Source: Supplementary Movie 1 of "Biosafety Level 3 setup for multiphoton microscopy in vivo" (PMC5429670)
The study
The authors build sealed cabinets around a multiphoton microscope and its laser so that dangerous pathogens can be imaged safely, and test the setup on mouse lung infected with Mycobacterium tuberculosis. The cabinet around the sample is ventilated and held at negative pressure.

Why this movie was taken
It records an infected lung with the cabinet at high negative pressure (90 Pa); another movie uses 20 Pa. It shows a live vibratome slice, in medium kept at 37 °C, from a Macblue x CD11c-YFP mouse 36 days after intranasal infection with virulent H37Rv-DsRed. Macblue (Csf1r-driven CFP, apparently blue-violet) and CD11c-YFP (apparently yellow) mark lung innate immune cells; some cells may carry both. Red should be the DsRed bacteria. Colours are inferred from the fluorophores. Single panel, 3D stack about 107 µm deep (supplement prints "107m"). Scale bar 20 µm. 28 frames; the clock runs to 0:00:27.00, but may not be calibrated, as the methods say stacks were taken over several minutes.

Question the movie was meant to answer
At this cabinet pressure, what do the recorded images and the labelled cells do over time?

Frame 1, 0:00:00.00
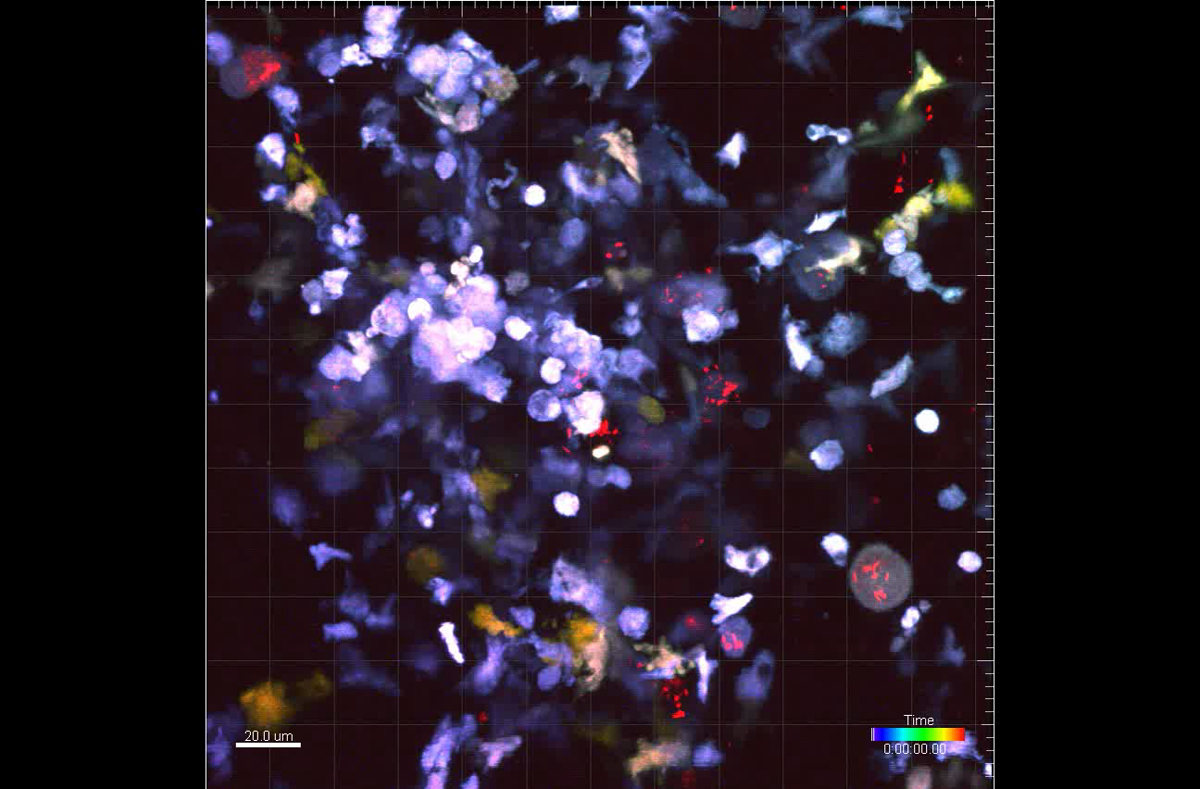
This is living lung tissue in chronic tuberculosis, where recruited phagocytes engulf *M. tuberculosis* and gather around it, often containing the bacilli without sterilising them. From other work, Macblue CFP in the lung marks monocytes and alveolar macrophages, while CD11c is carried by lung macrophages and dendritic cells (PMC4521583). In slices, such cells can crawl and probe with protrusions as long as warmth and oxygen sustain actin remodelling. The experiment asks whether they keep doing so, and whether the tissue stays steady enough to follow, under 90 Pa of negative pressure.

At day 36 the infiltrate is dominated by CFP-positive cells, some packed into an aggregate tens of micrometres across that is probably part of a granulomatous lesion. Around it, CFP cells range from rounded to elongated and branched, suggesting a mix of resting or stressed cells and cells poised to migrate. YFP-rich cells are fewer and scattered, and some appear to carry both reporters. DsRed bacilli are patchy: several lie within the outline of a large, round, faintly fluorescent cell about 19 µm across, probably a macrophage, while other clumps have no obvious labelled host and may be extracellular or inside unlabelled cells. Because the stack appears projected, overlap alone cannot prove contact or uptake, and one frame cannot show motility.

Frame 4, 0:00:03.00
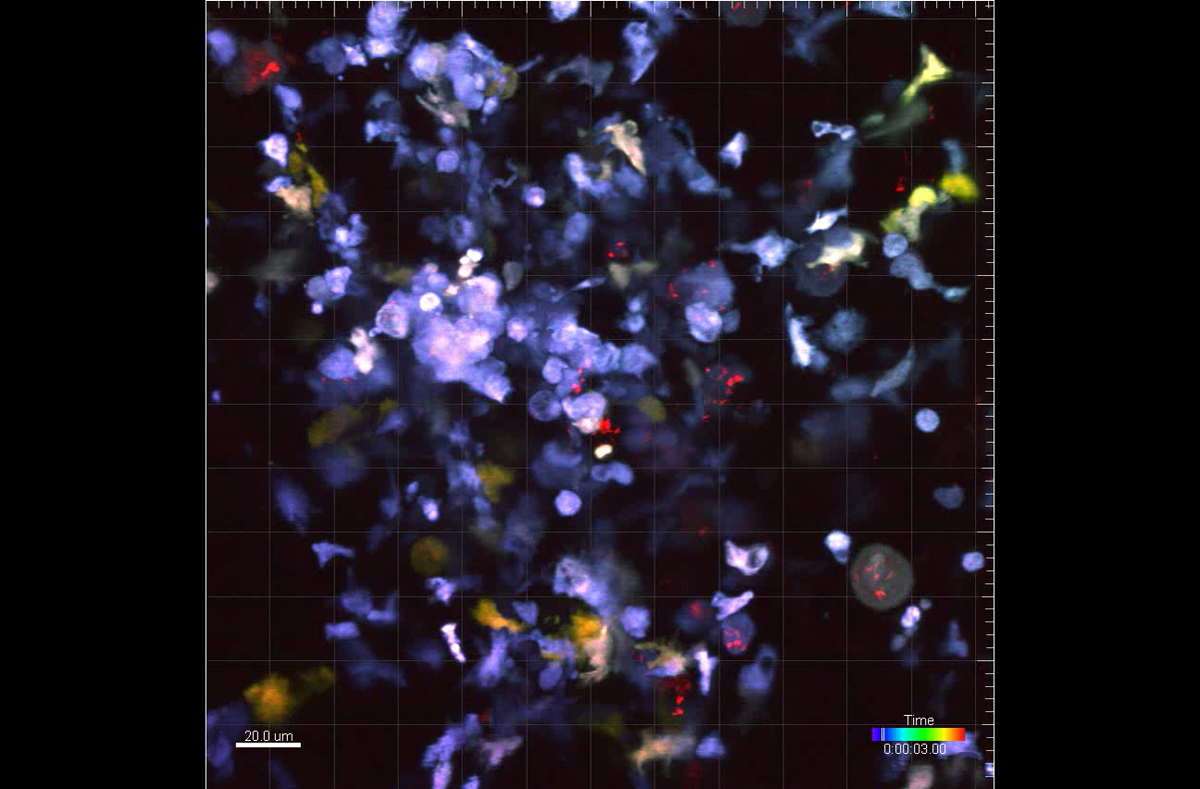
The infiltrate is mostly holding its ground: the packed aggregate keeps its layout and the branched CFP-positive cells beside it keep their protrusions, so the tissue is stable enough to track and few cells crawl far. Shape change is local. In the YFP-rich chain at the edge of the infiltrate, one cell becomes a compact, rounder body, perhaps retracting protrusions or turning in depth.

Bacilli inside the large round cell keep nearly the same arrangement but dim where they lie, and their visible area falls by more than half while the host's outline stays put. Bacilli held so steadily are probably confined in the host; their fading could be bleaching, sinking out of the imaged depth or loss of DsRed, and does not show killing. A small pale patch begins to show near one side of the host. The looser group near the aggregate rearranges a little but stays together, as if an unlabelled phagocyte held it.

CFP dims widely, especially in bright round cells, but unevenly: one rounded cell loses its crisp outline and is gone one stack later, while branched cells nearby stay bright. Bleaching alone should not be so selective, so movement out of depth or leakage from dying cells probably adds to it.

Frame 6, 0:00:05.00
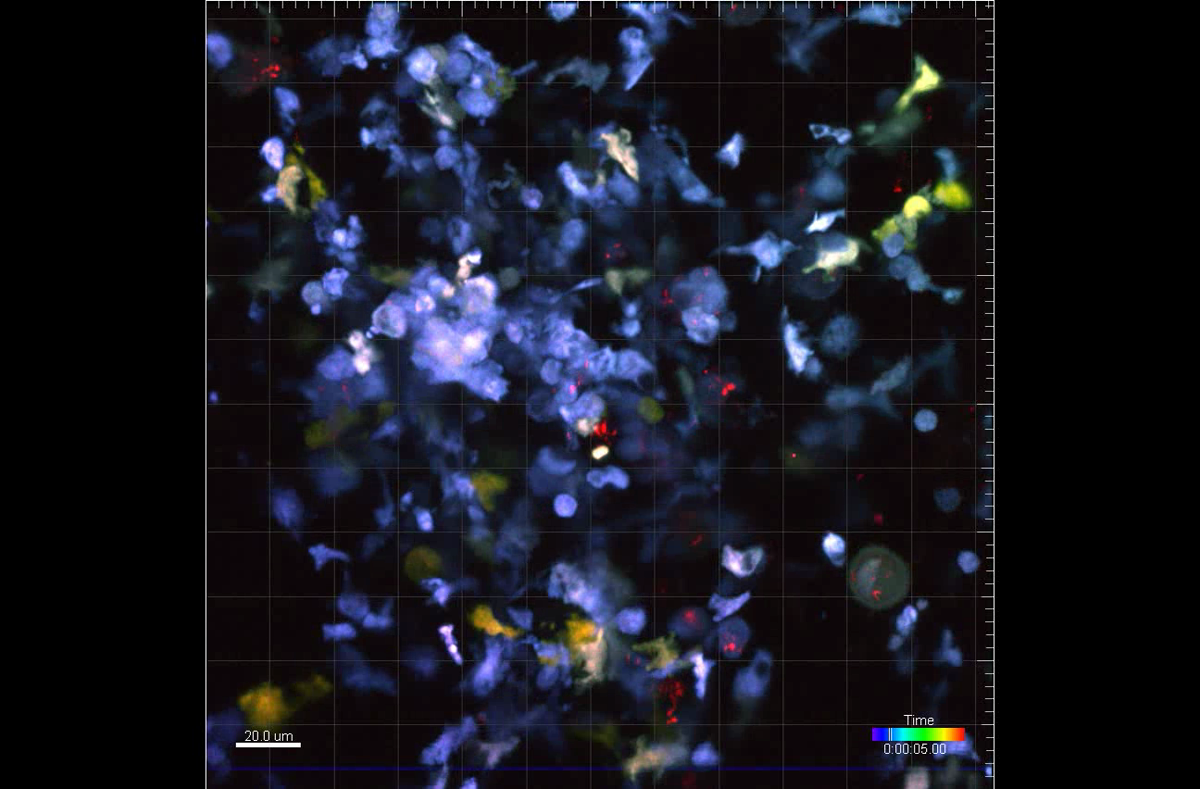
Individual phagocytes are remodelling within a largely stationary infiltrate. At its margin, a cell carrying both reporters pulls up from a broad, flattened shape into a tall crescent against a YFP-rich neighbour, mostly in the later part of this interval. The neighbour keeps its position, so local actin-driven crawling or reshaping fits better than tissue drift, which shifts many cells together by only about a micrometre. Another double-positive cell, lying over a faint round one, becomes broader with short projections, perhaps probing.

Inside the large round cell, a pale, textured inner region spreads into a crescent along one side and now stands out, mainly because the host around it fades while the inner region keeps its brightness. This could be the nucleus, a large vacuole, ingested material or a second cell. The host's bacilli go on fading in place, leaving one V-shaped group the clearest. A dense clump at the aggregate's lower edge stays bright meanwhile, so a general loss of DsRed signal does not explain it; a local shift in depth or loss of DsRed from these bacilli remains possible, and killing is not shown.

A bright, round cell in the aggregate loses its sharp outline, perhaps through reshaping or leaving focus.

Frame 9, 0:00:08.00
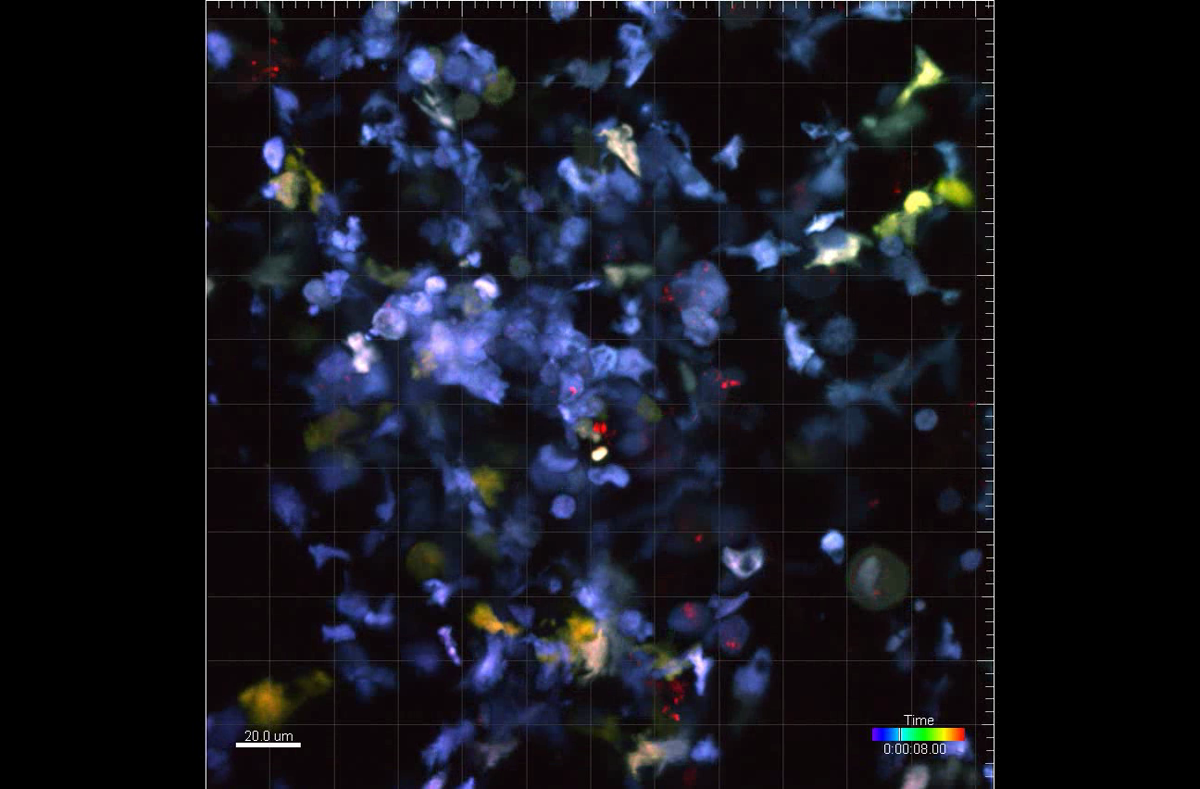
The aggregate's edge is turning over cell by cell while its core stays put. A double-positive cell stretched out from the aggregate's upper margin is lost early in this interval, leaving a few small round bodies that then dim. Its abruptness suggests fragmentation of a dying cell, although retraction or a move out of the imaged depth would look similar. Just beneath, the rim of a large round CFP-positive cell gives way more gradually to a bright cap over a faint YFP area, and a second YFP patch emerges lower in the aggregate. CFP cells shifting or dimming above YFP cells probably explain this better than new CD11c expression, which should take hours.

Near the aggregate, bacilli draw into a tighter clump. In the large round cell the last visible bacilli are a faint remnant of the V-shaped group, still in its old place, and the pale inner body is smoother and more distinct. The host keeps its outline, so it has not burst apart, but its CFP falls by about half and its YFP less, so slow leakage, bleaching or a change in depth is possible. Branched cells nearby barely move, so the tissue remains trackable.

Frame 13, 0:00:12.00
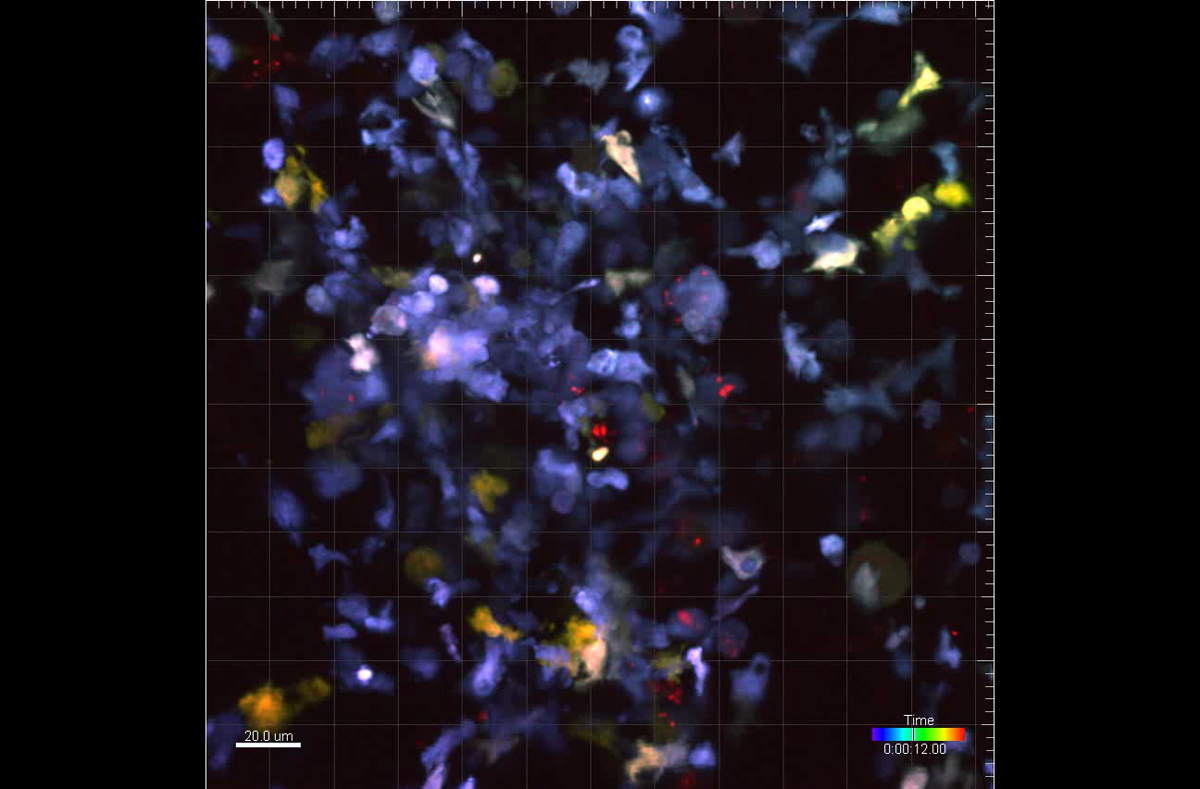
Phagocytes are reshaping around a lesion that stays anchored. Above the aggregate, a CFP-positive cell and a smaller body beneath it merge into one long, tapering shape, consistent with a process filling out, while a thin, tapered cell beside the aggregate holds its form. Within the aggregate, an early YFP brightening persists and broadens into CFP-rich territory, so a double-positive cell is probably surfacing or spreading between neighbours.

Other cells look less healthy. Small bodies above the aggregate give way to one compact, bright dot, perhaps a condensed apoptotic remnant. An isolated round CFP cell, fading since the start, breaks into a few ragged lobes late in the interval, which suggests fragmentation of a dying cell. A rounded CFP cell appears abruptly above the aggregate and stays, so it probably entered the imaged volume.

DsRed bacilli flash up beside a faint round cell at the aggregate's edge, shift a few micrometres along it in the next stack, and vanish, as if carried through the imaged depth. The large round host fades further while its pale inner body becomes wedge-shaped, and its bacilli are no longer evident. Because they faded gradually in place, movement out of depth, bleaching or host leakage are all possible, and killing is unproven.

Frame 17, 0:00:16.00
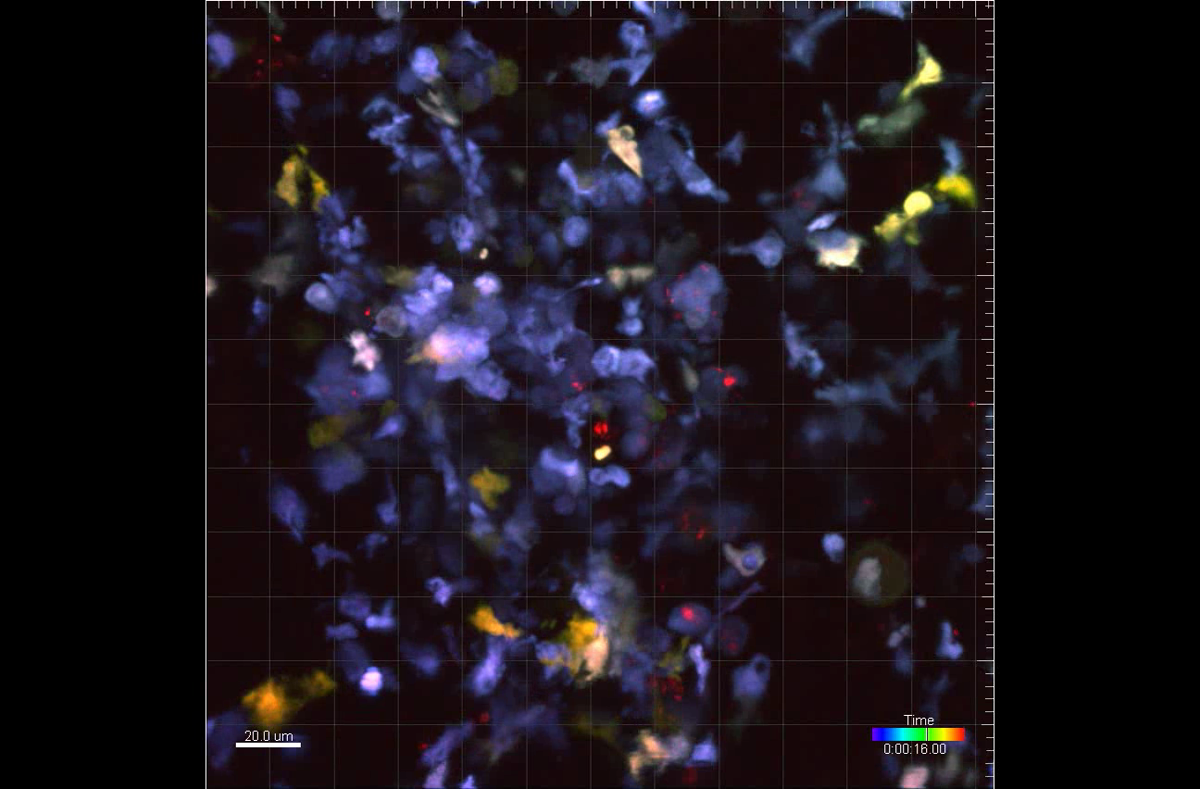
Phagocytes keep reshaping while the lesion stays anchored. In the aggregate, the cell carrying both reporters spreads, and late in the interval its YFP-rich side pushes a tapered projection past the margin, consistent with actin-driven probing. A neighbouring double-positive cell goes from lobed to star-shaped without travelling. Above them, an elongated CFP cell keeps its shape at first, then becomes a small sphere, perhaps rounding under stress or turning end-on.

DsRed bacilli reappear abruptly beside the faint round cell at the aggregate's edge, a few micrometres from where they flashed up earlier, and remain through the interval. Return from another depth, perhaps carried by an unlabelled host, is more likely than growth, since *M. tuberculosis* takes many hours to divide.

A round CFP cell touching the YFP pair turns ragged and vanishes late, together with a smaller CFP neighbour, and a dim YFP sphere vanishes early; departure or death is possible.

The large round host keeps fading and does not recover, while the pale inner body keeps its brightness, passes through a notched shape and ends more rounded. A nucleus or vacuole of the same cell should fade with it, so a second cell, inside or overlying the host, becomes more likely. The host's bacilli remain unseen.

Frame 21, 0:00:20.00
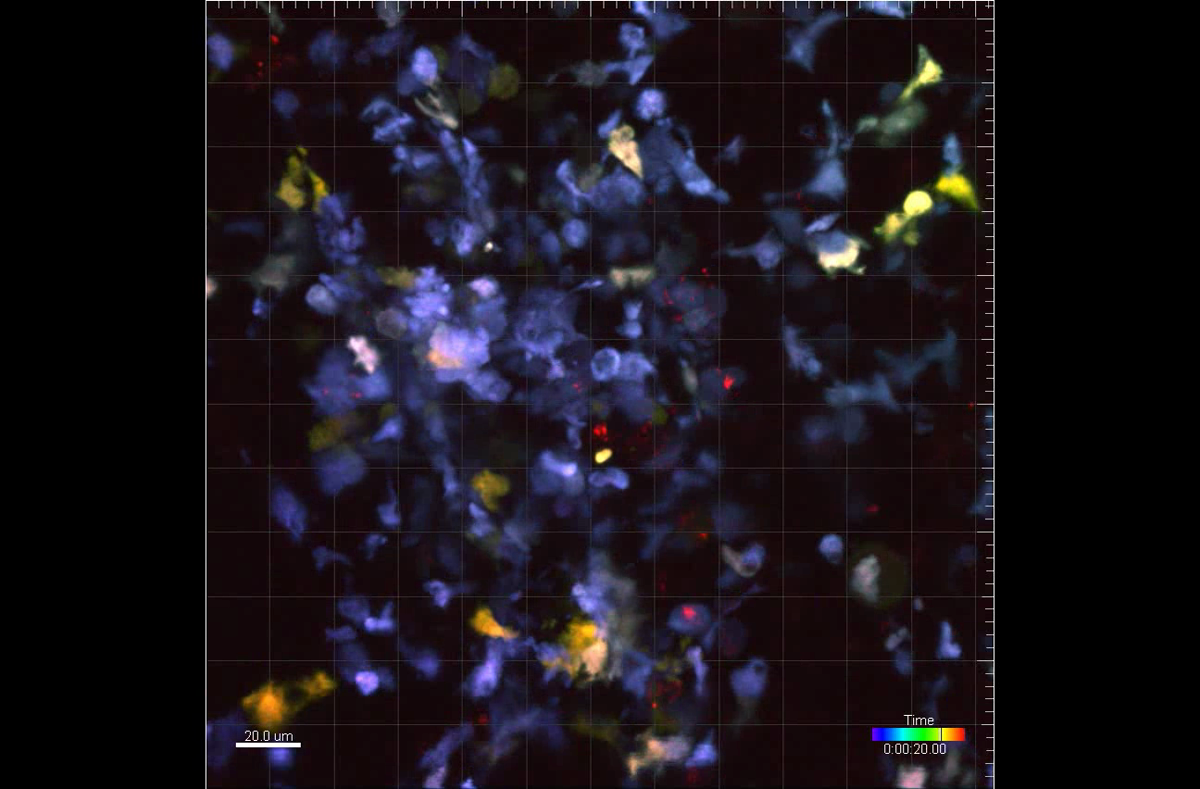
One infected site loses most of its CFP, while other cells round up or bleb in a lesion that stays anchored. To the right of the aggregate, a CFP-positive cell overlapping several DsRed bacilli is bright at first, then fades abruptly late in the interval, leaving fainter rounded bodies that it had covered or that lay beside it. Its bacilli stay roughly in place, slightly more spread, and neighbours keep their CFP, so bleaching or a bulk depth shift fits poorly. Membrane rupture with CFP leakage is plausible, but the uncovered bodies fit an overlying cell moving away just as well.

The double-positive cell in the aggregate withdraws its tapered projection early, so that extension was transient probing. Above it, a CFP cell gradually breaks into small round lobes, suggesting blebbing. Nearby, a lobed CFP cell settles into a bright-rimmed ring, perhaps rounding around a vacuole or nucleus.

The bacilli at the aggregate's edge shrink and fade gradually close to where they were, until only a trace remains, favouring passage out of the imaged depth over travel sideways. The large round host's inner body lengthens slightly again while the host fades further, still without visible bacilli.

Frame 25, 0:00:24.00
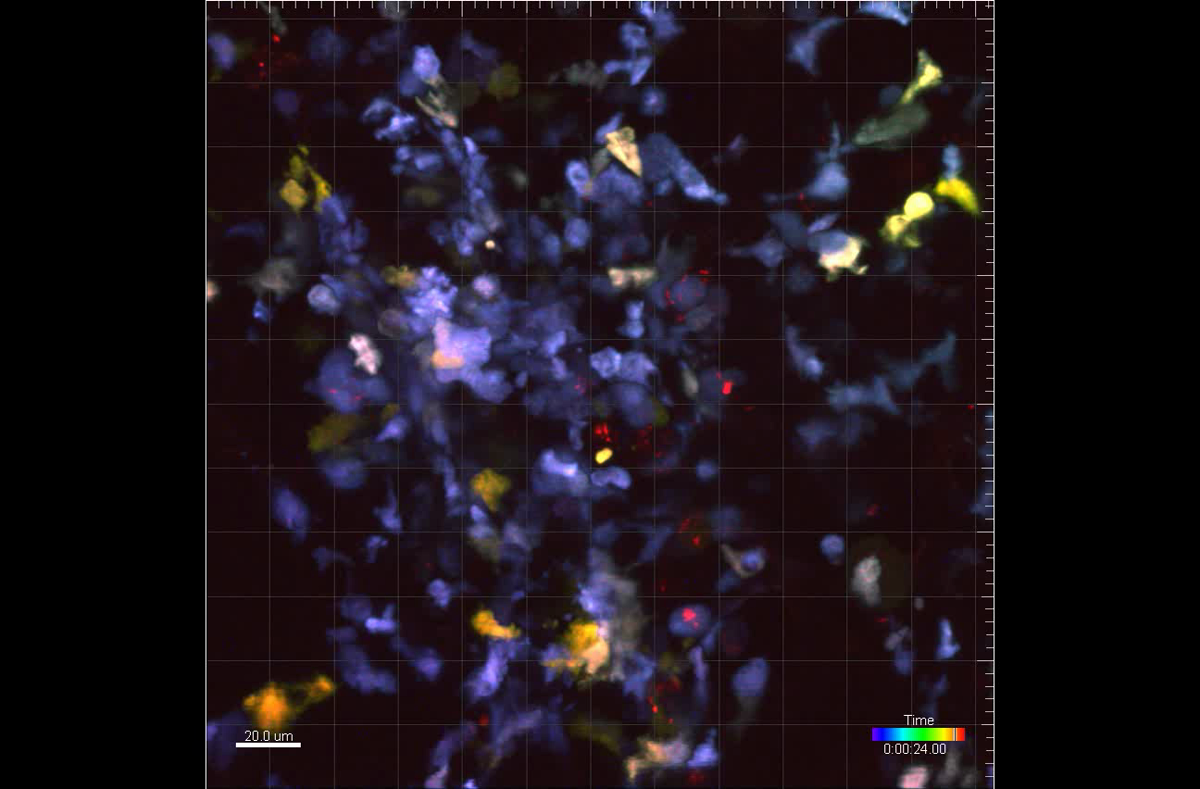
Phagocytes keep remodelling around the anchored lesion. Above the aggregate, a branched CFP-positive cell gradually draws in its processes and becomes a compact ring around a dark centre, perhaps a nucleus or vacuole. Beside it, a thin, weakly YFP-positive band becomes distinct, possibly a neighbour's protrusion.

Just right of the aggregate, a broad CFP cell with radiating processes loses its outline. Early on, a short CFP-positive rod extends below it, then shifts about 5 µm toward the aggregate, shortens to an oval and stays there as a separate body. It could be a cell fragment or a small crawling cell. The nearby bright-rimmed ring turns angular, so that form was transient. A round CFP cell above steadily dims and shrinks, and the thin tapered cell beside the aggregate, steady until now, dims and is then abruptly lost, through dying or moving out of depth.

Where the infected cell lost its CFP, the faint rounded bodies persist and the CFP does not return. Bacilli stay along the outer border of one body, with another small group just beyond it. Lasting outlines favour bacilli still held by or between cells, but cannot tell whether the bright cell ruptured or moved away.

